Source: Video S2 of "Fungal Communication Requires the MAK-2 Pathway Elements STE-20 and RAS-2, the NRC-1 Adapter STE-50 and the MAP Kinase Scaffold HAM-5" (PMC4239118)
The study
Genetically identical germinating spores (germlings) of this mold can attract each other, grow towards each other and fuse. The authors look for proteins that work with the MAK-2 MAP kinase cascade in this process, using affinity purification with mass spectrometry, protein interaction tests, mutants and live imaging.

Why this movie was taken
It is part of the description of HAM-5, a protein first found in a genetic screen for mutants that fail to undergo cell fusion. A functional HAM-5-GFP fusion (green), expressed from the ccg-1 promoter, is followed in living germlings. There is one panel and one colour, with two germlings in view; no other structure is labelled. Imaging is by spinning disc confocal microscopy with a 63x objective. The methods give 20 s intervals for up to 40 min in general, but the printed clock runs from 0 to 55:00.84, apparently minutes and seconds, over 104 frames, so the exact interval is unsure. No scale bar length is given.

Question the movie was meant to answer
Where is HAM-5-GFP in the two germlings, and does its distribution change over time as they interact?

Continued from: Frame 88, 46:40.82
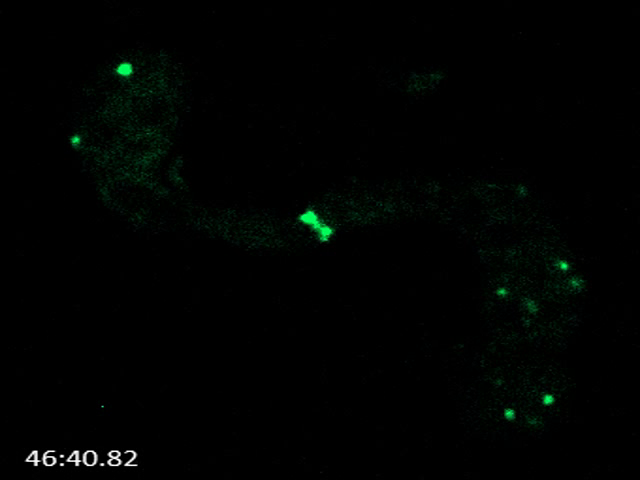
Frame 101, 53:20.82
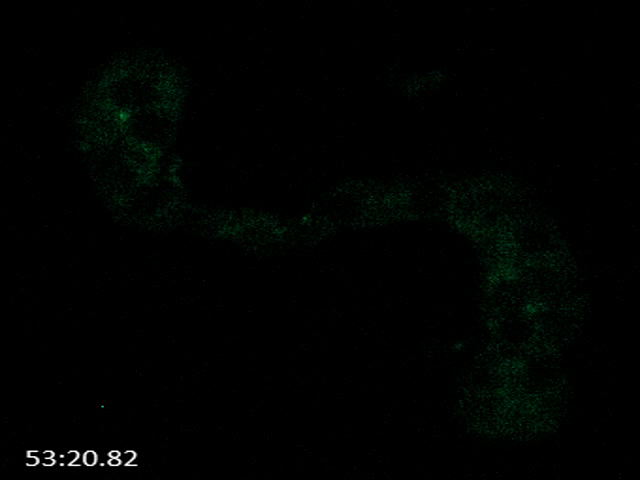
The germlings have broken their alternation: both now hold HAM-5 mostly in the soluble state at once, and the contact band has dispersed, so the earlier retention there was only temporary. The middle of the band fades ahead of its two ends between 46:40 and 48:40, and by 50:20 only weak spots remain at its edges. That favours a ring seen edge-on around an opening pore, though uneven release would look similar.

The last bright body puncta disappear by 50:20, and the left cell's sixth assembly phase, due near 50:30, has not started, with only one weak punctum by 53:20. The left cytosol does not brighten as its puncta dissolve. In earlier cycles it was about twice as bright when soluble as the right cytosol was when soluble; from 50:40 to 53:00 it is only about 1.3 times as bright. Bleaching should dim both alike, so exchange between the two cytosols is a good explanation. A dark, nucleus-sized compartment also moves along the right arm from about 49:20 and stops beside the former contact by about 52:00.

Fusion, with mixing of the cytoplasms, is the likeliest reason: two cells sharing one cytoplasm could not keep opposite states. In other work HAM-5 stays at the contact only until the cytoplasms mix (PMC4238974). Without a cytoplasmic or membrane marker, the pore and mixing are inferred, and signalling could have stopped without fusion.

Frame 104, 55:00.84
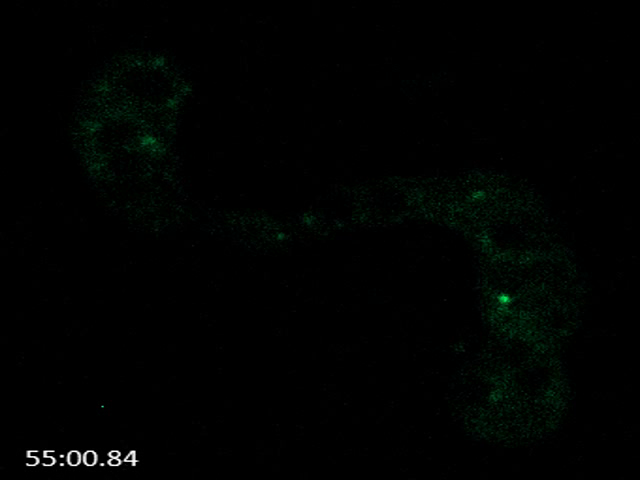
The pair stays out of alternation: HAM-5 remains mostly soluble on both sides, and the few puncta that return do so in both at once. The left body gains several faint spots near its edge and one brighter, hazy one inside by 55:00, more than four minutes after its sixth assembly phase was due. In the right body a hazy patch present by 54:00 sharpens into one bright punctum, and a weak spot appears near the bend. A focus shift around 53:20 to 54:00 may have brought some of these into view. Weak assembly in phase would fit a fused pair, because after fusion HAM-5 oscillates in step across joined hyphae (PMC4238974), and another oscillating protein does so in fused germlings (PMC13075794). The left cytosol, usually the brighter when soluble, is now no brighter than the right, again as sharing would predict, though the focus shift weakens that comparison.

Where the cells met, no band re-forms; a small spot on one edge persists, becoming hazier, and another appears just inside the left tip. The loss of tip-focused recruitment also fits fusion. One dark compartment stays beside the former contact while others rearrange in both bodies, but none can be followed across the junction, so fusion remains inferred.

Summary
Two identical *Neurospora* germlings take turns moving HAM-5-GFP from a soluble cytosolic pool into assemblies at the tip and in the body. In each cell, HAM-5 usually gathers first at the tip cortex facing the partner, then in body puncta that become fewer and larger as the cytosol dims, and later dissolves. The left cell's assembly phases begin near 0:40, 10:20 and 20:00, and by 30:40 and 40:40. The right cell's begin near 5:00, 14:40 and 24:40, and by 34:40 and 44:20. This is an antiphase rhythm of about ten minutes, probably run by mutual signalling that controls HAM-5 assembly.

The tips grow together throughout, halving the gap by 7:40, and appear to touch by about 23:40, yet alternation continues. From about 32:40 to 46:40 HAM-5 never fully leaves the contact, though its amount there still rises and falls. The band then disperses by about 50:20, alternation stops, and both cells remain mostly soluble to 55:00, with a few puncta. The two cytosols also become more alike in brightness. Fusion is the likeliest explanation, but is inferred.

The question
HAM-5-GFP is found in the cytosol, at the tip cortex facing the partner, in puncta through the cell body and, later, where the cells meet. Its distribution clearly changes as they interact: the cells hold opposite states at 0:00, 7:40 and 26:20, and are partway through a handover at 15:40. The reversal is plain by 2:40, when the left cell is assembled and the right mostly soluble. Retention at the contact shows from 32:40 to 46:40, and the end of alternation from 50:20 to 55:00. The movie answers the question clearly for this pair. It does not show what drives the cycle or when fusion occurs. MAK-2 is not imaged here; in other pairs it moves with HAM-5, and HAM-5 puncta do not cycle without it (PMC4238974).

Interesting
First, body puncta cycle far from the tip and become fewer and larger (16:00 to 17:20), while tip beads stay fine. HAM-5 may form reversible condensates that cortical tethering keeps small. I am confident of the cycling, less of merging. Fast volumetric imaging, photobleaching and MAK-2 inhibition, using an inhibitor-sensitive allele, could test this.

Second, the contact band swings with the left cell, more than halving from 33:40 to 38:40 and at least doubling by 44:20, without clearing. It forms two lobes by 46:40, then fades from the middle. As the last puncta go, the left cell's soluble signal drops from about twice the right's to about 1.3 times. This could be a ring around an opening pore, followed by mixing; I am confident of the sequence, moderately of mixing, unsure of the pore. A membrane dye, three-dimensional imaging and a cytoplasmic marker in one partner would test it, with fusion-blocked mutants as a comparison.

Third, a tip advances while its HAM-5 is soluble (left, 18:40 to 20:00; right, by 23:40). Growth may not need visible assembly at that moment. Confidence is low to moderate, because a dim tip edge is hard to place and the advance runs into the next recruitment. Tracking a membrane marker alongside HAM-5 would show whether growth speed follows the cycle.

